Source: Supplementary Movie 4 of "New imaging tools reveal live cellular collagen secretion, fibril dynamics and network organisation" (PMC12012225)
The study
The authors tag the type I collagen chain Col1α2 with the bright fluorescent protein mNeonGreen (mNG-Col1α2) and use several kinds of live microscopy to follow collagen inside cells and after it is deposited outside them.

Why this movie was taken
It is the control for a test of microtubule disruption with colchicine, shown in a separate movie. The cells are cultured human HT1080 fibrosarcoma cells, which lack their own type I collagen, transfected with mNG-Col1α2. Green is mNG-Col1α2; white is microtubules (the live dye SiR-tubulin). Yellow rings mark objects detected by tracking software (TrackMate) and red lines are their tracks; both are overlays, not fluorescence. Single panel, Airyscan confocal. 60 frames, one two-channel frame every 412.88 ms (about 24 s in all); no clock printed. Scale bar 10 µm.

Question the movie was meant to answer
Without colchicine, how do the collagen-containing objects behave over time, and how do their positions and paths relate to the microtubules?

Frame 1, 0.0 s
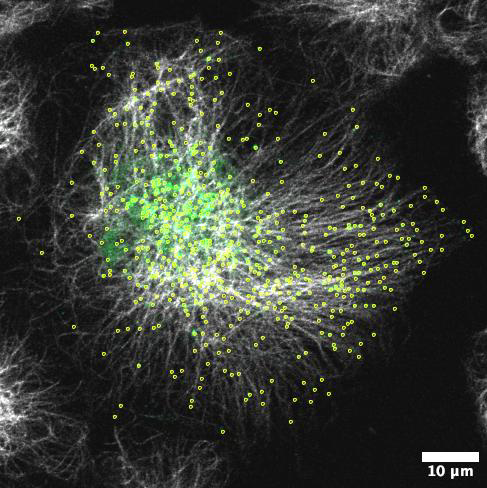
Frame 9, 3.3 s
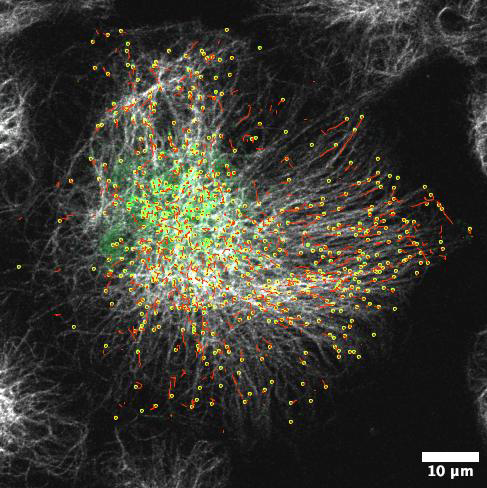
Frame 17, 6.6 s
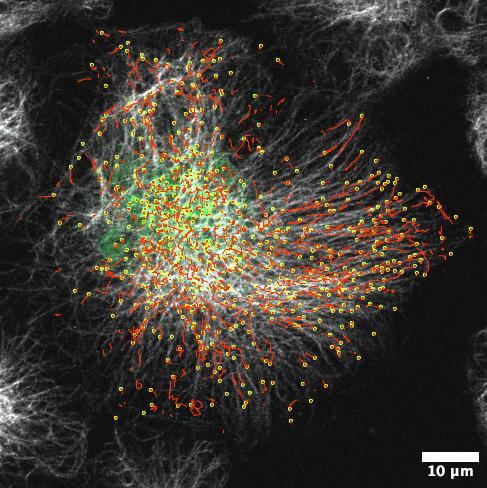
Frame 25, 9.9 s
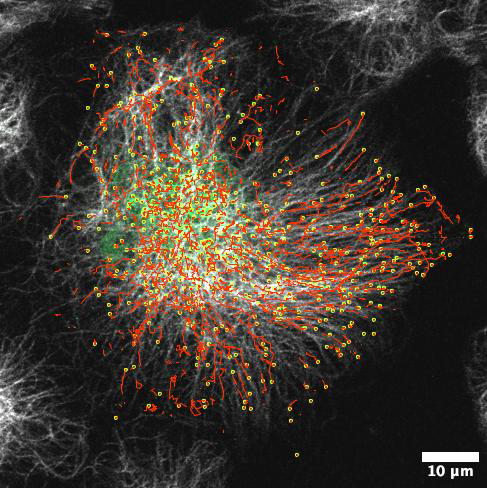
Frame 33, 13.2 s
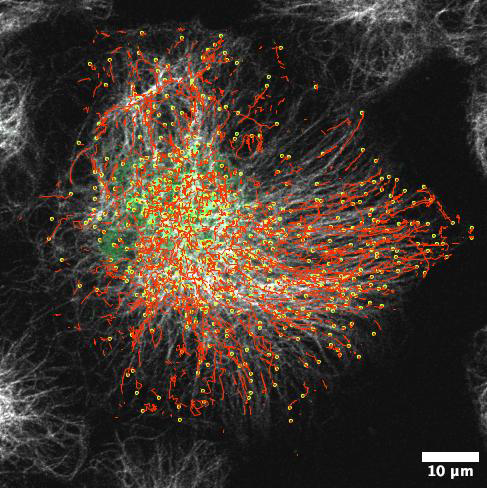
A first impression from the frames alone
One object runs out, back and out again along the same route. An object covers about 3.5 µm outward, returns about 4 µm, then goes outward again and stalls, always along one line. Keeping the route through two reversals suggests that opposing motors share one carrier and that it stays on the same filament or bundle. This is unexpected for a simple one-way secretory carrier. It could be a recycling or endolysosomal compartment holding collagen.

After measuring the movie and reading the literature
Collagen carrier shuttles back and forth
One collagen-containing carrier ran outward, back and outward again along one path before leaving it sideways; this exact pattern was found once among 304 moving objects in its cell, while single reversals are more common and resemble those already known for ordinary secretory vesicles.

The causes are untested. No motor, carrier marker or microtubule polarity was imaged, and the two colchicine movies hold only 2 and 6 movers, too few to show that reversals stop.

The motion itself is real. Followed ring by ring in all 60 frames, the object runs out 3.4 µm, returns 3.9 µm, holds about a second and runs out another 3.5 µm, within 0.10 µm (SD) of one line up to frame 41. The first reader's 'always along one line' then fails: the object turns off sideways and its stall lies 1.5-1.9 µm from the route. In nine sampled frames around the turns no other ring was nearer than 2.9 µm, against a largest step of about 0.8 µm, so a swap is very unlikely. The outer half of the route lies on a faint tubulin ridge, with other ridges within 0.7-1.75 µm. One filament cannot be told from a bundle.

How common is it? In this cell 36 of 304 movers reverse by at least 1.5 µm, but only 18 of those keep a straight path. Three of 304 reverse twice, and this is the only double reversal with swings of at least 3 µm. In unannotated Movie 1, 19 of 169 reverse, 12 of them on a straight path; 2 reverse twice, neither on a straight path. Of six raw kymographs there, three show clear turns and three are ambiguous. A Saos-2 control gives 2 of 22. Movement is mostly outward: 190 net outward against 42 inward here, 73 against 33 in Movie 1.

The simplest account is a secretory carrier with opposing motors, which is inferred. The reader's view that this is unexpected for a secretory carrier is not supported: Rab6 secretory vesicles switch direction acutely, with inward runs assigned to dynein, and dynein and kinesin on purified vesicles reverse without regulators. A recycling or endolysosomal identity is not excluded. A collagen-KIF5A study proposed dynein on the same vesicles but, in the passages read, describes only restarts in the same direction.

The source paper mentions objects moving away from the membrane and one TIRF carrier that passes a site and returns. Its carrier figures plot paths, sizes and speeds, not reversals, and this movie's legend mentions only outward travel.

What is left as new is small: a clear example and rough counts in two HT1080 cells.

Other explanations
1. Recycling or endolysosomal compartment holding collagen. For: such organelles move both ways (search opening), and no marker was imaged. Against: reversal does not single such a class out, since Rab6 secretory vesicles do it too. Not excluded; about 0.15.
2. One motor type switching between antiparallel microtubules in a bundle. For: filaments are not resolved. Against: two retraces within 0.1 µm, in a lobe whose filaments fan outward. Polarity untested; about 0.07.
3. Tracker identity swap. For: raw spot hidden under the overlay; half of six Movie 1 kymographs are ambiguous. Against: nearest other ring >=2.9 µm in 9 of 9 sampled frames, a ring in every frame. About 0.02 for this object.
4. Drift or diffusion. Against: a neighbouring ring holds its place while this object shuttles; runs of 3-4 µm with 0.1 µm sideways spread. About 0.01.

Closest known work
Nearest: PMC7710357 (opened by search terms). Rab6 secretory vesicles with 'a clear and acute switch of direction' were analysed; inward runs assigned to dynein. Same: reversal of single secretory vesicles. Differs: no collagen cargo.
PMC5496869 (opened by search terms): mCherry-Col-1 vesicles with KIF5A, 0.56 µm/s, stop and restart in the same direction; dynein on the same vesicles and a tug-of-war proposed, not shown. Same cargo; no single-vesicle reversal in the passages read.
PMC10662051 (opened by search terms): purified dynein and kinesin-3 on vesicles give runs, pauses and reversals without regulators, in vitro.
PMC4021352, PMC10511052, PMC9452499: search openings only, not opened.
Left as new: a measured example and rough reversal counts for type I collagen carriers in two HT1080 cells.

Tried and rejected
Identity swap at this object: rejected on nearest-ring distance in 9 sampled frames. Off-filament path: not supported, though the ridge test covers only the outer half and lacks a random-line control.
Results that went against the reading: departure from the line after f41; whole-track perpendicular SD 0.45 µm; half of reversing tracks here (18 of 36) and 7 of 19 in Movie 1 fail the straight-path cut; 0 of 2 Movie 1 double reversals pass it; 3 of 6 Movie 1 kymographs are ambiguous (295 crosses brighter objects, 393 starts in a crowd, 598's last counted swing may jump to another trace); fractions fall with threshold, 79/385, 36/304, 14/243, 3/129 here and 37/249, 19/169, 9/116, 3/57 in Movie 1 at 1, 1.5, 2 and 3 µm; a few objects still move with colchicine, one by 5.6 µm.
Limits: nearest-neighbour relinking and incomplete ring detection (300-420 per frame here, sparse in Movies 5 and 10), so counts are approximate and may include linking errors.

